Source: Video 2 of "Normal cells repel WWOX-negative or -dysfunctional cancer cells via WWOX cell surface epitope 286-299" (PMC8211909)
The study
The authors place two cell populations opposite each other and film them, to test whether the tumour suppressor protein WWOX, part of which sits at the cell surface, affects how cells respond to one another. They compare cells with functional WWOX (WWOXf) and cells with absent or dysfunctional WWOX (WWOXd).

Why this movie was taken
It is a migration assay pairing two mouse L929 fibroblast lines, TNF-sensitive L929S (classed WWOXf) and TNF-resistant L929R (classed WWOXd), in RPMI with 10% serum. They were grown in the two chambers of a culture insert, which was removed to leave a cell-free gap of about 500 µm. The video legend puts L929S on the left and L929R on the right; the related figure legend gives the opposite sides, so the sides are not certain. The view is greyscale transmitted light, with no colour marker visible. The printed clock appears to run to about 2160 min (36 h). The legend says one frame per 10 min, but the clock and number of distinct frames suggest about 15 min. Scale bar label 200 µm.

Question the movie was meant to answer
How does each of the two populations move and fare over time when facing the other across a gap?

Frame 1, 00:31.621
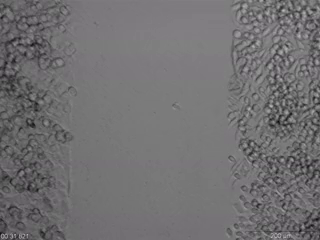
Two mouse fibroblast populations face each other across a bare strip, each freed on one side from the contacts that held it in place. Fibroblasts normally crawl by pushing out actin-driven lamellipodia, gripping the substrate through integrin adhesions and pulling the rear forward by myosin contraction. Contact with neighbours restrains protrusion, so an open edge biases them outward. Because both lines share the medium, secreted factors can cross before the cells touch, and the experiment asks whether WWOX status, partly through protein at the cell surface, alters how each line advances, retreats or survives. L929S responds to TNF by dying and L929R resists, but no TNF addition is described here, and the sides cannot be assigned with certainty.

Neither population has yet invaded: the gap is almost empty, and both fronts still follow the lines left by the insert walls. One population has larger rounded cells, many clumped over thin, well-spread cells whose faint margins reach a nearly straight border. The other is smaller-celled and more crowded, with spindle-shaped cells among the rounded ones and along its front. Rounded cells could be loosely attached, piled up, mitotic or dying; one still frame cannot distinguish these. The differing density and spreading could themselves influence migration, independently of WWOX.

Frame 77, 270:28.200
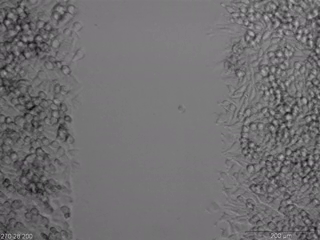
Over four and a half hours, both fibroblast lines have begun to leave their fronts, and the smaller-celled population is moving faster. Its edge cells have elongated into spindles pointing into the gap, turning a fairly straight edge into a ragged fringe roughly 40 µm ahead, with thin processes reaching further. The larger-celled line advances perhaps half as far, with only short, faint protrusions and a few cells past the old insert line. Neither population retreats or shows clear death. The lag probably reflects the time needed to polarise and build new adhesions; the difference could come from WWOX status, density or spreading.

By about 75 min, a strand of cells at the faster front had swung into the gap, then by 135 min it folded back and later settled against the edge. This looks like a partly detached cohesive strip, probably loosened by insert removal and pulled back by actomyosin tension or moved by fluid, rather than crawling migration.

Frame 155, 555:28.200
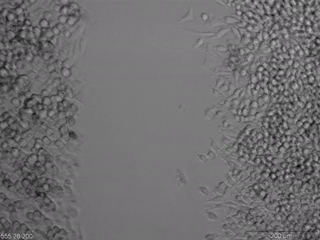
The smaller-celled fibroblasts are shifting from a fringe that advances together to one that also sheds single cells. The most advanced of these are about 100 µm ahead of where the edge stood at 270 min. One flat cell, already ahead of the lower front, crawled obliquely on at roughly 25 µm/h, while a triangular cell broke away from the spindles near the upper front by about 450 min and then slowed. Such escape suggests weak cell-cell adhesion, with free cells steering by their own lamellipodia. Behind them, the spindle-rich zone has filled with compact cells, probably through forward movement, division or both. Rounded cells, including a close pair, now lie ahead of the front and might be dividing or poorly attached.

The larger-celled line has gained only about 15 µm, and some of its thin edge cells lie along the border rather than pointing outward. One cell at its front had become compact and dark by about 480 min and could be dying. The main fronts remain roughly 320 µm apart, so any mutual influence so far would have to travel through the medium; intrinsic motility or crowding could equally explain the asymmetry.

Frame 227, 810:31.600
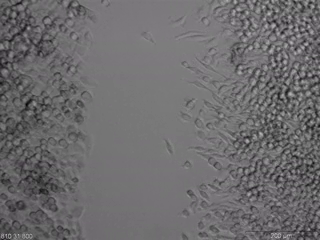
The smaller-celled fibroblasts are now invading as a sheet behind independent scouts. Three rounded cells just ahead of this front at 555 min moved farther out, so they were probably not simply dividing or dying. One crossed roughly 280 µm (about 65 µm/h), stayed rounded, and now lies a few tens of µm from the opposite front. That speed with so little spreading suggests weak adhesion, perhaps helped by fluid drift. Two others slowed as they flattened and elongated, as expected when adhesions mature. The flat cell that led earlier apparently stalled and was overtaken by the fringe.

Behind them, the middle of the fringe gained about 60–70 µm as many spindles aligned outward. Crowding, contact inhibition or a diffusible cue could all bias them this way.

The larger-celled line crept only about 20 µm, mostly through thin, broad margins, and sent out no scouts. The compact dark cell at its front stayed in place until 780 min, then shrank to small remnants by 795 min, which looks like an isolated death followed by breakup or detachment. Its neighbours kept their place, neither front retreats, and no widespread death is evident; the main fronts remain roughly 250 µm apart.

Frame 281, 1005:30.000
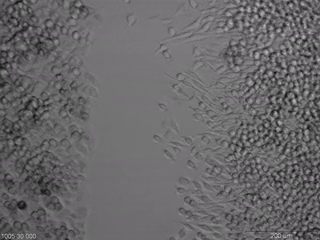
The smaller-celled fibroblasts keep invading while the scouts still in view falter, so the visible advance now comes mostly from the fringe behind them. The fastest scout, the rounded one, passed out of view along the gap by 825 min, before any contact could be seen. Near the top, spindles have aligned end to end into a stream whose tip moved about 40–50 µm (roughly 15 µm/h), probably as cells follow one another's shapes and tracks. The lowest fringe gained less. The mid-gap scout extended a forward process by about 900 min but made little net progress, and neighbours have now joined it. The upper scout crawled some 65 µm, mostly by 945 min, then stalled about 100 µm from the opposite front. Stalling is common in single fibroblasts that lose polarity, so it does not by itself indicate repulsion.

Behind the fringe, small thin patches within the crowd expose elongated, spread cells, consistent with crowded cells moving outward.

The larger-celled front still creeps, by only about 10 µm and with local thin protrusions. Deeper in this line, another cell became compact and dark by about 855 min and could be dying, but there is no wave of death.

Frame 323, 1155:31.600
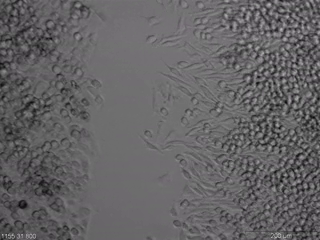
The smaller-celled fibroblasts keep gaining ground slowly while drawing cells out of their crowd. Most of the fringe moved some 20–50 µm, a pace like that of the previous interval, while its lowest part held still. Fewer fringe cells are rounded and more are long, outward-pointing spindles. In the middle, the spindle zone reaches some 40–50 µm back into what was dense crowd, a thick clump near the border has loosened, and thin patches within the crowd persist. This probably reflects piled cells moving into freed space, regripping and polarising.

The upper stream fragmented by about 1080 min as its leading spindles separated from cells behind, again suggesting weak cohesion. The upper scout resumed crawling, sideways rather than across, and left the view by about 1110 min. The mid-gap group rearranged repeatedly; its newest leading spindle points across, about 100 µm from the opposite front.

In the larger-celled line, one thin cell protruded near the top, while two flat edge cells thickened or rounded late, perhaps for mitosis or detachment. The compact dark cell hardly changed, as expected if already dead; widespread death is still absent.

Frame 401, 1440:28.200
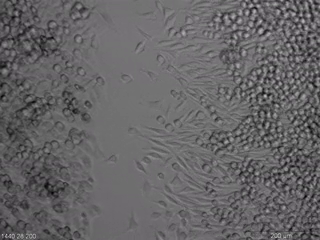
The smaller-celled fibroblasts are crossing in force again, with new scouts and an advancing sheet. A rounded cell near the upper front travelled some 130 µm obliquely (about 28 µm/h), without a stall and largely compact. Another, from the mid-gap group, moved about 100 µm, then spread into a triangle roughly 40 µm from the other line, presumably as its adhesions strengthened. Behind them the middle and lower fringe gained about 70–80 µm, while the crowd behind opened into fans of aligned spindles, which supports recruitment from piled cells. The grainy cluster near the upper front is the strip that folded back there in the first hours. It has stayed put as cells streamed around it and is now drawing into a ball, so its cells probably hold together more tightly than their neighbours, although some within it may be damaged.

The larger-celled line neither retreats nor advances much, apart from one thin cell near the top extending about 30 µm. One of its edge cells stayed rounded throughout without dividing, so mitosis now looks unlikely. The compact dark cell faded and was gone by about 1230 min, as a dead, loosely held cell might. The lines still do not touch, so close approach has not visibly repelled either.

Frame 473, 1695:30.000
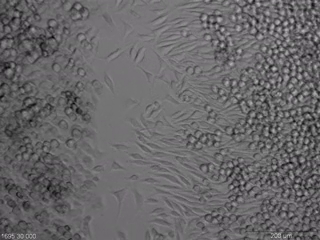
The first smaller-celled scout has reached the larger-celled line, and neither side visibly retreats or dies. The triangular scout crawled some 40 µm to the opposite margin by about 1560 min, then stayed there, low and elongated. Stopping there would fit contact inhibition of locomotion, or simply a lack of free substrate, though membrane contact cannot be resolved. A second scout crept about 50 µm closer, then stretched out alongside the border, some 30 µm short of it. That could be guidance by thin margins, a local cue or chance.

Several other single cells followed 65–75 µm into the gap, while the middle of the fringe gained roughly 50 µm. One rounded cell ahead of it became two smaller ones between 1455 and 1485 min, probably a division, so proliferation may add cells here. Behind, clumps of rounded cells shifted outward as spindles opened lanes between them, suggesting that piled cells continue to supply the advance. The folded strip loosened from its ball into a strand, still cohesive while spindles passed it.

The larger-celled line remains nearly stationary, so the closing gap, now roughly 65–85 µm between main fronts at its narrower parts, reflects mostly one-sided migration.

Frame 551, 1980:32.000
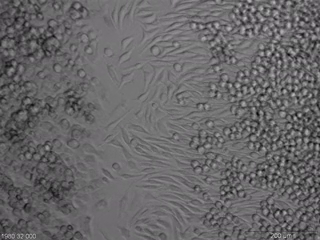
The smaller-celled fibroblasts are closing the last of the gap as an ordered sheet, and in the middle of the field they have come up to the larger-celled border. Spindles there advanced about 40 µm by 1785 min, then more slowly, and their processes now end at or near the opposite margin. Neither side recoils, which argues against strong contact repulsion, although the true edges of such thin cells are hard to resolve. Elsewhere the fringe gained roughly 30–60 µm.

Near the bottom, spindles that pointed outward now bend into a swirl. Crowded fibroblasts commonly align with their neighbours, so packing is probably beginning to steer these cells along with free space. The scout stretched beside the border has shifted only slightly.

The invading sheet is also proliferating: one spindle in the middle rounded up by 1755 min, was a pair at 1785 min, and both halves had flattened by about 1830 min, the course expected of mitosis. Several other rounded cells have appeared within and ahead of the fringe without dividing yet, among them a triangular cell near the border that balled up by 1905 min. The larger-celled line still barely advances, and no spreading death follows this close approach.

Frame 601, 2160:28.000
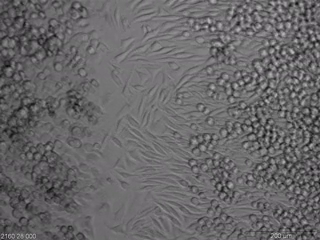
The smaller-celled fibroblasts have stalled where they met the other line and are instead filling in and rearranging behind it, so the remaining bare space shrinks at perhaps 3–4 µm/h, about half its previous pace. In the middle, processes that reached the opposite margin have shortened or turned, leaving the main spindle tips some 20–40 µm short of it. This slightly weakens my no-recoil reading. Mild contact inhibition is possible, but so is ordinary turning, since many cells here now lie obliquely or along the border. Near the top, spindles have joined the scouts, making a continuous stream.

The lower swirl has opened into diverging, outward fans, so it was a temporary packing pattern. Rounding had more than one outcome. Near the top, a cell that balled up by 2070 min became a pair at 2115 min and stayed one, most likely a division. Another showed as a close pair from 1995 to 2040 min but looked single again by about 2070 min, so its cytokinesis may have failed or one cell may have hidden the other. The triangular cell near the border simply flattened again by 2040 min, so its rounding was probably not mitosis. Behind, lanes of aligned spindles still separate clumps of rounded cells.

The larger-celled line changes little, and no spreading death appears. By 36 h closure remains incomplete and mostly one-sided, but the movie alone cannot attribute this to WWOX.

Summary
Removing the insert freed two fibroblast populations to crawl into bare space, where open edges normally favour actin-driven protrusion and adhesion to substrate. By 270 min, the smaller-celled line had a spindle-shaped fringe about 40 µm ahead, while the larger-celled line lagged. By 555 min, smaller cells were detaching as scouts, a sign of weak cohesion, and by 810 min an aligned sheet was following them. Around 1155 min, the crowd behind was thinning into spindles, so piled cells probably helped feed the advance. Division added some cells: one spindle rounded, split and flattened between about 1740 and 1830 min.

A scout reached the opposite margin by about 1560 min, and the middle of the sheet came up to it by 1785–1980 min. By 2160 min, those processes had shortened or turned, and the bare space was filling in more slowly. The smaller-celled main front had covered roughly 250–300 µm, against some 60–80 µm for the larger-celled line. The gap stayed incompletely closed, with neither population retreating as a whole and no spreading death.

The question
Partly. The movie clearly shows unequal migration: between 00:31 and 1155 min the smaller-celled line supplied all the scouts and most of the advance, and the 1695 and 2160 min frames show the other line still near its early position. Both populations persisted. Two compact dark cells in the larger-celled line, one lost by 795 min and one by about 1230 min, look like isolated deaths, both before contact; viability was not measured. Near contact, the 1980 and 2160 min frames show no sustained retreat, only mild local turning or shortening. Elsewhere, WWOX-deficient L929R cells were reported to turn back on meeting L929 cells and, in mixed culture, to kill them over 48 h [PMC6529460]; neither is evident here as a population response.

The movie cannot say which line is L929S, because the legends disagree on sides. In another L929 pair, the TNF-sensitive cells were elongated and loosely packed, and the resistant ones less spread, compact and more adherent [PMC2246987]. That would make the looser, smaller-celled line L929S, but the sublines differ and confidence is low. Nor can the movie say whether WWOX status causes the difference. Density and spreading differed from the start, and each line facing itself or an empty gap is needed as a control.

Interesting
The crowded, rounded cells may act as a migratory reserve. From 1155 min, spindle lanes opened between their clumps as the front advanced. I am moderately confident of recruitment, but spindles exposed beneath the clumps could contribute, and so does division, seen at about 1785 min and again, probably, at 2115 min. Sparse nuclear labelling with tracking, with and without a proliferation block, would separate these.

Some early scouts moved while compact, one at about 65 µm/h between 555 and 810 min, and later scouts spread and slowed. This could be low-adhesion migration followed by adhesion maturation, but fluid drift is possible, so confidence is low to moderate. Tracking beside inert beads, imaging paxillin and inhibiting ROCK would test it.

Near the opposite margin, some smaller cells lay along the border (1695 min), and by 2160 min many spindles were oblique to it. Mild contact inhibition, a local matrix or secreted cue, or simple packing could explain this; confidence is low. Membrane-labelled lines would reveal true contact, and conditioned medium, swapped matrix and WWOX rescue or knockdown would separate the causes.

